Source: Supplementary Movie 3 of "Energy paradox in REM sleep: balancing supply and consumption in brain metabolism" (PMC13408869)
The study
The authors image the cortex of living, head-fixed mice through the intact skull during natural sleep, with brain-wave and neck-muscle recordings to classify NREM sleep, REM sleep and waking. They follow blood volume and metabolite sensors.

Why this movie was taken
It illustrates the search for short recurring patterns (motifs) of blood volume change. Left hemisphere; the sensor line is not stated for this movie. Far left: ΔF/F of directly excited YFP (dYFP) in brain cells; blood absorbs the light, so dYFP dims when local blood volume rises. Next: the fast component (0.05–0.2 Hz band-pass, envelope, each frame rescaled separately, so brightness does not compare amplitude between frames). Middle: two example 6 s motifs from unsupervised factorisation (seqNMF), on cortical region outlines. Right: each motif's temporal weight (occurrence over time); blue shading marks REM, bar 100 s. The red line appears to mark current time; the discs' meaning is not stated. Sleep state is printed top left. Playback speed and spatial scale are not given.

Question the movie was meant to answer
Are there recurring spatial patterns in fast blood volume fluctuations, and does their occurrence relate to sleep state?

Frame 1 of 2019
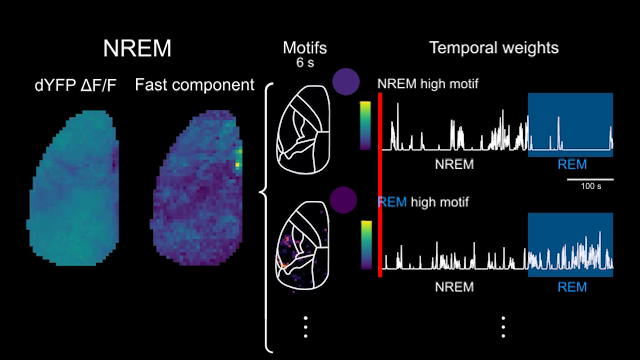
The mouse cortex is in NREM sleep, its blood volume set by the arterioles, capillaries and veins that supply it. Smooth muscle and pericytes adjust vessel calibre in response to local neurons, astrocytes and brainstem neuromodulators, and arterioles also oscillate on their own near 0.1 Hz (vasomotion), inside the band filtered here. In other work, noradrenaline fluctuates over tens of seconds during NREM and falls below waking and NREM levels in REM (PMC9099715), when cortical arterioles dilate further and blood volume rises (PMC7758068). YFP in brain cells serves as the light source, and haemoglobin dims it as vessels fill.

At this moment the dYFP signal is fairly even across the hemisphere, apart from a thin dim strip at the midline, so no broad region stands out as strongly engorged or drained. The fast fluctuations are patchier, relatively strongest in a small spot at that midline strip, perhaps a large midline vessel or an edge effect.

The experiment asks whether such fluctuations recur as 6 s patterns tied to sleep state. Both weights sit near baseline at the start. Across the plotted record, one motif comes in scattered NREM bursts and becomes sparse in REM, while the other occurs in both states but is much denser in REM. The two maps are learned templates rather than ongoing activity: the REM-high template opens with small foci, mainly in lateral, probably somatosensory, cortex, and the NREM-high template opens blank.

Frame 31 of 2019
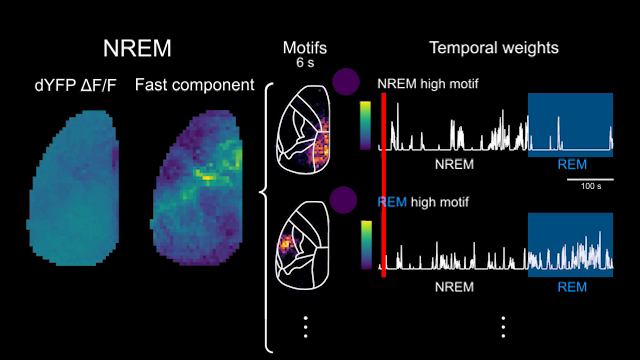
During NREM, the cortex's fast vascular fluctuations form a local event that then moves. A zone in anterolateral, probably sensorimotor, cortex came to dominate and held for a few seconds. The strongest fluctuations then shifted into an oblique band from posterolateral cortex to the midline. This took roughly 7 s, within the 5–20 s periods of the filter. Early on, dYFP dimmed in anterolateral cortex while posterior cortex brightened slightly, and the two evened out about 3 s later. Blood volume therefore rose in front while it fell slightly behind, which fits a travelling or out-of-phase change in vessel calibre better than one uniform change. Arterioles probably dilated and relaxed there, driven by local neurons, neuromodulators or vasomotion; blood signals alone cannot separate these.

Both weights stay near baseline, so neither motif explains this event well. In the learned templates, the NREM-high motif builds along the midline, strongest posteriorly (probably retrosplenial), while the REM-high motif condenses into one lateral somatosensory focus.

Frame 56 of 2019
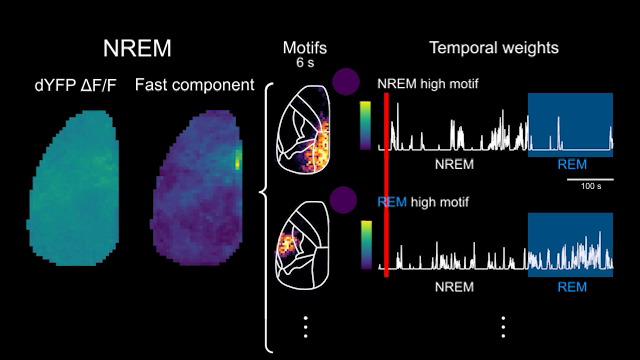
The travelling fast event in NREM cortex has ended. The oblique band breaks up within about 2 s, and the strongest relative fluctuation then stays in the small midline spot seen at the start. dYFP was dim in a strip at this spot and then recovered to match its surroundings, so blood volume there may have fallen. A large draining vein at the midline could do this, though an edge effect or slight brain movement remains possible. The rest of the cortex is not necessarily quieter, because rescaling to one strong spot makes it look weak. Broad dYFP shifts reverse within seconds, showing no sustained filling or emptying.

Both motif weights stay at baseline throughout, and the fast map accordingly shows neither a lateral nor a broad posteromedial focus. The NREM-high template fills posteromedial, probably retrosplenial, cortex and reaches adjacent visual areas, while the REM-high template widens around its somatosensory focus. Both templates are still building after about 14 s of recording, so these 6 s patterns are not shown in step with ongoing activity.

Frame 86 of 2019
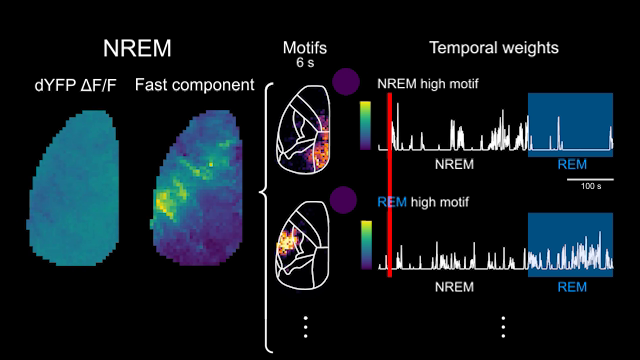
In NREM cortex, fast blood volume fluctuations flare again in lateral, probably somatosensory, cortex. The midline spot stays dominant for about 3 s, then a faint oblique band appears and within a further 1–2 s is strongest laterally, with narrow patches toward anteromedial cortex. It holds there for the next few seconds without travelling. These patches may follow middle cerebral artery branches, with arterioles dilating and constricting together, though neuronal drive and vasomotion remain indistinguishable. Lateral dYFP brightens as the band appears and then dims below its starting level about 2–3 s later, more strongly than the hemisphere as a whole, so vessels there empty and refill; they are cycling, not steadily filling.

The REM-high disc, probably showing current weight, lights briefly about 2 s before the band appears and 3 s before the lateral focus is strong. Because seqNMF lays each motif's template forward in time from its weight (PMC6363393), the weight marks the motif's onset, so this order is expected. The match is partial: the real focus lies more posteriorly and its band reaches further medially. A REM-high pattern can thus probably occur weakly in NREM. The NREM-high template is fading, while the REM-high template has peaked and begun to shrink.

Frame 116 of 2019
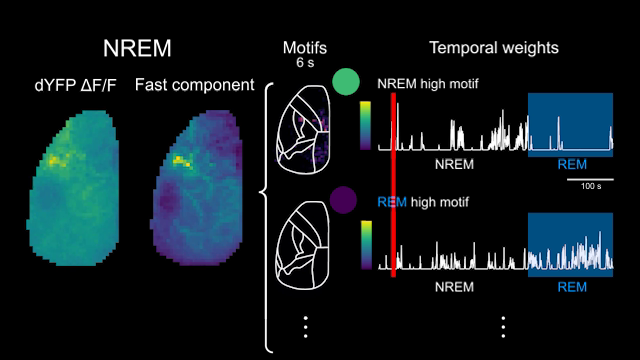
The NREM cortex appears to be losing blood volume, most sharply in anterolateral, probably sensorimotor, cortex. Within about 2 s of the lateral band fading, fast fluctuations concentrate in a narrow anterolateral streak and hold there for several seconds. In the last 2–3 s, dYFP brightens at the same streak and more mildly over much of the hemisphere, so haemoglobin is absorbing less light. Arterioles probably constrict, perhaps along a middle cerebral artery branch. Fine branching lines also emerge across posterior cortex, suggesting that the vascular tree is responding more widely. In other work, noradrenaline surges in NREM constrict cortical arterioles, which could explain this spread, but noradrenaline is not measured here.

The NREM-high weight now climbs into its first tall burst and its disc brightens in step, supporting the reading that discs show current weight. The REM-high weight stays low. The NREM-high motif's posteromedial focus is not yet evident in the fast map; if the weight marks motif onset, it may follow within 6 s.

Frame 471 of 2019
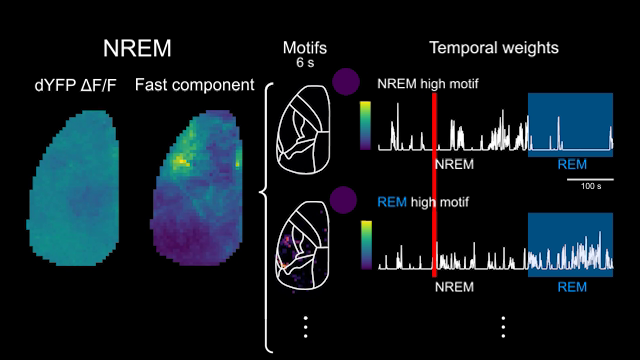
The cortex remains in NREM about 88 s later, and in that time the NREM-high motif has shown its clearest match so far. Within about 3 s of the first weight peak, fast fluctuations leave the anterolateral streak and fill much of posterior cortex, including posteromedial, probably retrosplenial, cortex, along vessel-like branches. They last several seconds after the weight falls and end in a more central and lateral band. This order supports the weight as a marker of motif onset. dYFP dims over medial parietal cortex toward the end of this event, so vessels there gain blood for a few seconds. The tallest NREM-high peak, about 12 s after the first, is followed by a weaker posterior patch alongside a stronger anterolateral one.

The cortex then spends about a minute switching mainly between the anterolateral streak and the midline spot, with only smaller weights. Fixed cortical sites suggest that particular vessel branches or local circuits are used repeatedly. The midline is less certain: its dYFP brightens sharply several times, and a companion display of this recording (Supplementary Movie 2) shows neck-muscle bursts at those moments, so slight brain movement or brief arousal is likely. At the latest, the midline spot dominates for several seconds, then the anterolateral streak broadens over probable sensorimotor cortex and overtakes it.

Overall dYFP still cycles around a stable level. The REM-high weight has a few isolated peaks, so that motif is not exclusive to REM.

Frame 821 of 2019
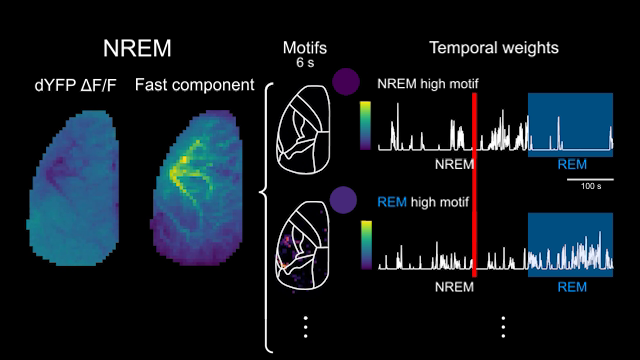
The cortex stays in NREM for about 87 s more, and each motif now has a clear counterpart in the fast map. Two NREM-high bursts come about 15–20 s apart. The first is followed by branches in central and posterior cortex, mixed with lateral ones. During the second, fluctuations strengthen along vessel-like branches in posteromedial, probably retrosplenial and visual, cortex and then fill much of the posterior half, outlasting the weight by 1–2 s, as expected if the weight marks the onset of a 6 s pattern. Posterior dYFP dims on the way, so vessels there fill briefly.

Between the bursts, lateral, probably somatosensory, cortex develops a V of branches for about 6 s, with modest REM-high weights, and dYFP dims along the same V. Roughly 12 s after the second posterior phase, the REM-high weight rises modestly again and the same V returns; dYFP dims along it within about 4 s, so blood volume rises there. Arterioles, probably of the middle cerebral artery territory, likely dilate together; local neuronal drive or vasomotion could cause this.

The REM-high pattern thus occurs in NREM too, alternating with posterior events. Because seqNMF presumably fitted these same data, the match is not independent proof.

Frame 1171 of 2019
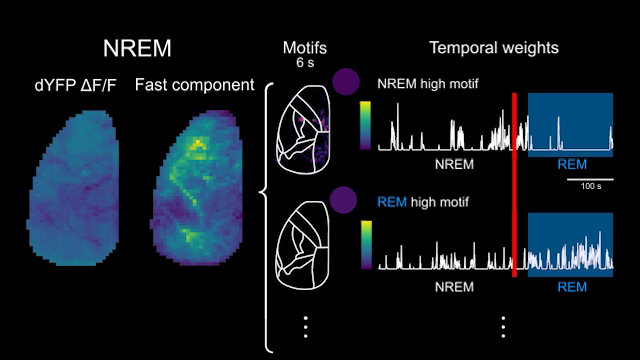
The NREM cortex is now in its longest run of posteromedial events, and its vessels are filling more broadly. After about 30 s of weaker lateral and midline activity, posteromedial cortex is recruited repeatedly over some 35 s as NREM-high weights recur. About 2–4 s after a late strong weight, fluctuations gather at the posterior margin, then spread along branching vessels over much of the posterior half and persist for roughly 10 s while moderate weights continue. The persistence probably reflects overlapping 6 s events. As the NREM-high weight falls, fluctuations move to lateral, probably somatosensory, cortex with a modest REM-high weight, then to anterior cortex. The two patterns thus alternate within NREM.

Filling is abrupt before it is sustained. Over about 6 s, dYFP falls to the bottom of its scale across much of the posterior two-thirds, in step with the fast posterior branches, then regains most of the loss within about 4 s. It then settles at about half its earlier level with dark vessel-like lines. Arterioles probably dilate in a large posterior surge and then stay partly dilated, as when noradrenaline falls during NREM; broad neuronal drive could do the same. A companion display of this recording (Supplementary Movie 2) shows theta rhythm strengthening from about the time of the recovery, so this is probably the approach to REM rather than an ordinary NREM cycle.

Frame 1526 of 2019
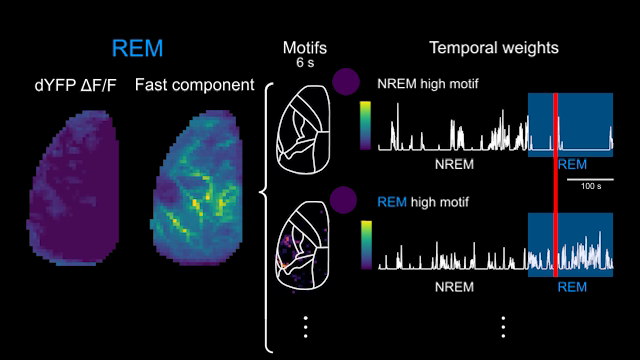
The cortex has entered REM, and its vessels are now far fuller than at any sustained point in NREM. Filling spreads from back to front: posteromedial cortex is already the dimmest region just before the REM label and reaches the bottom of the dYFP scale about 10 s after it, while lateral and anterior cortex get there at about 20–30 s. dYFP stays near that floor to about 60 s, with slight patchy recovery anteriorly and laterally. In other work, locus coeruleus neurons fall silent in REM (PMC9099715) and arterioles keep dilating over about a minute (PMC7758068), so loss of noradrenergic tone probably contributes. Acidification could add to the dimming, because YFP is pH-sensitive.

The motifs change over at the same time. NREM-high bursts continue up to the label, with a posteromedial focus at onset; within about 4 s lateral, probably somatosensory, branches take over as the REM-high weight becomes frequent, and they hold for some 15 s. Later a compact lateral focus forms as the REM-high weight rises again, closely matching its template, and shifts anterolaterally within about 4 s. A small NREM-high weight follows, and posteromedial branches join some 7–11 s later, a loose match.

The boundary is gradual: Supplementary Movie 2 shows the same recording but marks REM about 22 s earlier, so the last NREM-high bursts may belong to the transition or to early REM.

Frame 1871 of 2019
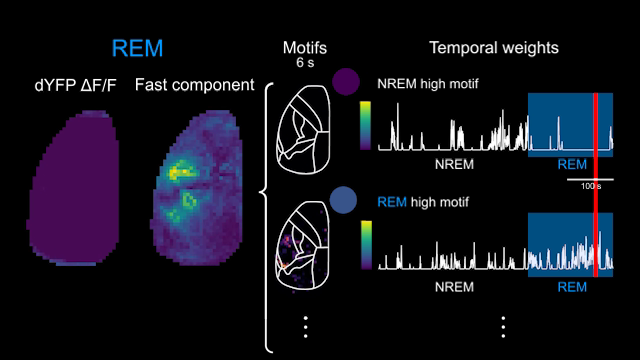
The cortex is about 145 s into REM, its vessels still heavily filled and its fast fluctuations now concentrated in lateral, probably somatosensory, cortex. dYFP is almost uniformly at the bottom of its scale, so sustained dilation probably persists, but any further filling would be hidden.

REM did not exclude the posteromedial motif at first. About 65 s in, the NREM-high weight reaches one of its tallest peaks, and within roughly 2–5 s posteromedial, probably retrosplenial and visual, branches strengthen and last several seconds. The NREM-high weight then falls to zero from about 75 s and stays there, with posteromedial cortex relatively quiet.

Over the last 28 s or so, a lateral focus keeps returning, often as a V of vessel-like branches, while the REM-high weight is mostly moderate. When that weight falls, fluctuations shift posterolaterally for several seconds, then the V returns as the weight recovers. Such repeated use of the same branches suggests that local drive rhythmically dilates middle cerebral artery arterioles, on top of the brain-wide dilation. Bursts of whisker twitching during REM could supply it, though whiskers are not measured here; vasomotion is an alternative.

The focus is strong only in relative terms. In Supplementary Movie 2, which shows the same recording without frame-by-frame rescaling, lateral fluctuations are now about half their NREM size and posteromedial ones about 40%. REM thus favours the lateral pattern by share, not by size.

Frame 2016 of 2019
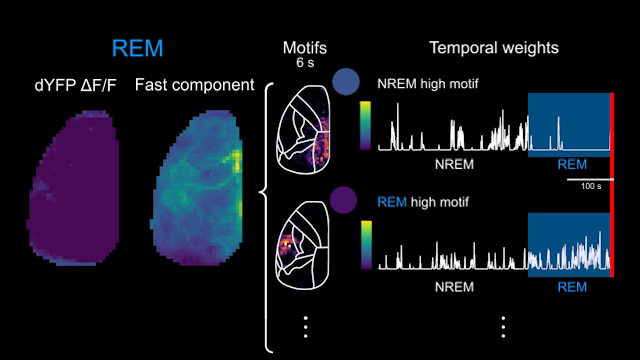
The cortex stays in REM with its vessels still heavily filled, and its fast fluctuations leave lateral and anterolateral cortex for the midline only at the very end. For about 30 s, activity cycles through lateral and posterolateral branches, with a brief central streak. A lateral focus already present in probable somatosensory cortex becomes most dominant about 3 s after the tallest REM-high peak, then gives way to posterolateral branches. A broader anterolateral focus follows a later peak by about 4–6 s, again in the order expected if the weight marks motif onset. Local drive or vasomotion probably keeps recruiting the same arterioles.

The NREM-high weight rises over the last 6 s, while the anterolateral focus still dominates; in the last 2–3 s two midline sites take over, joined by faint vessel-like lines across the hemisphere. This loosely fits the medial template, though a midline vein or slight brain movement remains possible, and band-pass filtering is least reliable at the end of a record. dYFP recovers only in tiny marginal patches, so no broad emptying is evident, and the record stops before any exit from REM.

Across this recording, REM changes the mix of recurring patterns rather than switching one off completely; one REM episode cannot show how general this is.

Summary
Vessels in the mouse cortex change calibre on two timescales: brief local fluctuations and slow, widespread filling. dYFP reports filling by dimming. By the scale bar, the record covers about 500 s, with REM labelled from about 318 s.

In most of NREM, dYFP varied around a stable level. Fast fluctuations moved between recurring sites: a lateral band at about 20 s, an anterolateral streak at about 28 s and again at 117 s, posteromedial branches at about 32–36 s, 175–183 s and repeatedly from 247 to 280 s, and a lateral V at about 168 s and 200 s. Posteromedial and lateral events alternated. At about 277 s dYFP plunged across posterior cortex, mostly recovered within 4 s, then stayed at about half its earlier level until REM. Posteromedial cortex reached the bottom of the scale first, and by about 30 s into REM almost everywhere had. Arterioles probably dilated widely, as expected from noradrenergic withdrawal in other work, though pH may contribute. Lateral, probably somatosensory, branches were then recruited repeatedly, with one clear posteromedial event about 65 s into REM, until midline sites returned at the end.

The template maps loop every 29 s or so in both states, so their growth and fading are playback, not cortical activity.

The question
The movie answers this largely for this recording. Fast fluctuations return to the same regions: fluctuations in each motif's territory follow its weight by about 3 s (correlation about 0.7 posteromedially and 0.6 laterally), while mismatched weight and territory show none. That lag fits a weight marking onset of a 6 s template that peaks midway. The NREM-high weight averages about three times more in labelled NREM than in REM; it still peaks at about 65 s of REM and is absent from 75 s until the last seconds. The REM-high weight averages about four times more in REM. Frames 129–137, 725–741 and 1113–1129 best show posteromedial events, and frames 821, 1321 and 1785–1869 lateral ones. Other events fit neither motif (frame 31). Both motifs occur in both states, so the preference is relative. The companion Supplementary Movie 2 shows the same recording but starts REM about 22 s earlier; with that boundary the NREM-high preference shrinks to about 1.6-fold, while the REM-high preference holds. One REM episode, two selected motifs and weights probably fitted to these data cannot establish generality.

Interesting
1. The posteromedial motif clusters as theta rises and the cortex fills, and posteromedial vessels fill first. In mouse calcium imaging, retrosplenial and visual activity becomes more frequent before REM (PMC9653484), so the motif could mark the approach to REM. Confidence is low to moderate, with one transition. Test: align weights to many REM entries and to failed transitions, with neuronal calcium and a noradrenaline sensor, and silence occipital cortex or locus coeruleus.

2. Fluctuations repeatedly follow the same vessel-like branches, including a lateral V in both states, along which dYFP dims in NREM. Arteriolar trees may partly set the motif shapes. Confidence is moderate for the recurrence and low for vessel identity. The midline spot is different: its strong NREM brightenings coincide with neck-muscle bursts, so it may be movement. Test: map arteries and veins in the same mouse, image single arterioles with two-photon microscopy, and compare with neuronal calcium.

3. Lateral events persist while vessels are heavily filled, but they are smaller. In Supplementary Movie 2, which shows them without frame-by-frame rescaling, later REM fluctuations are about half their NREM size laterally and about 40% posteromedially. Dilated arterioles may have less range left, or their drive may weaken, more so posteromedially, so the REM-high motif may partly reflect what remains after rescaling. Confidence is moderate for the drop and low for the cause. Test: measure arteriole diameter and reserve (for example with carbon dioxide) in REM, film the whiskers, and rerun seqNMF without rescaling.

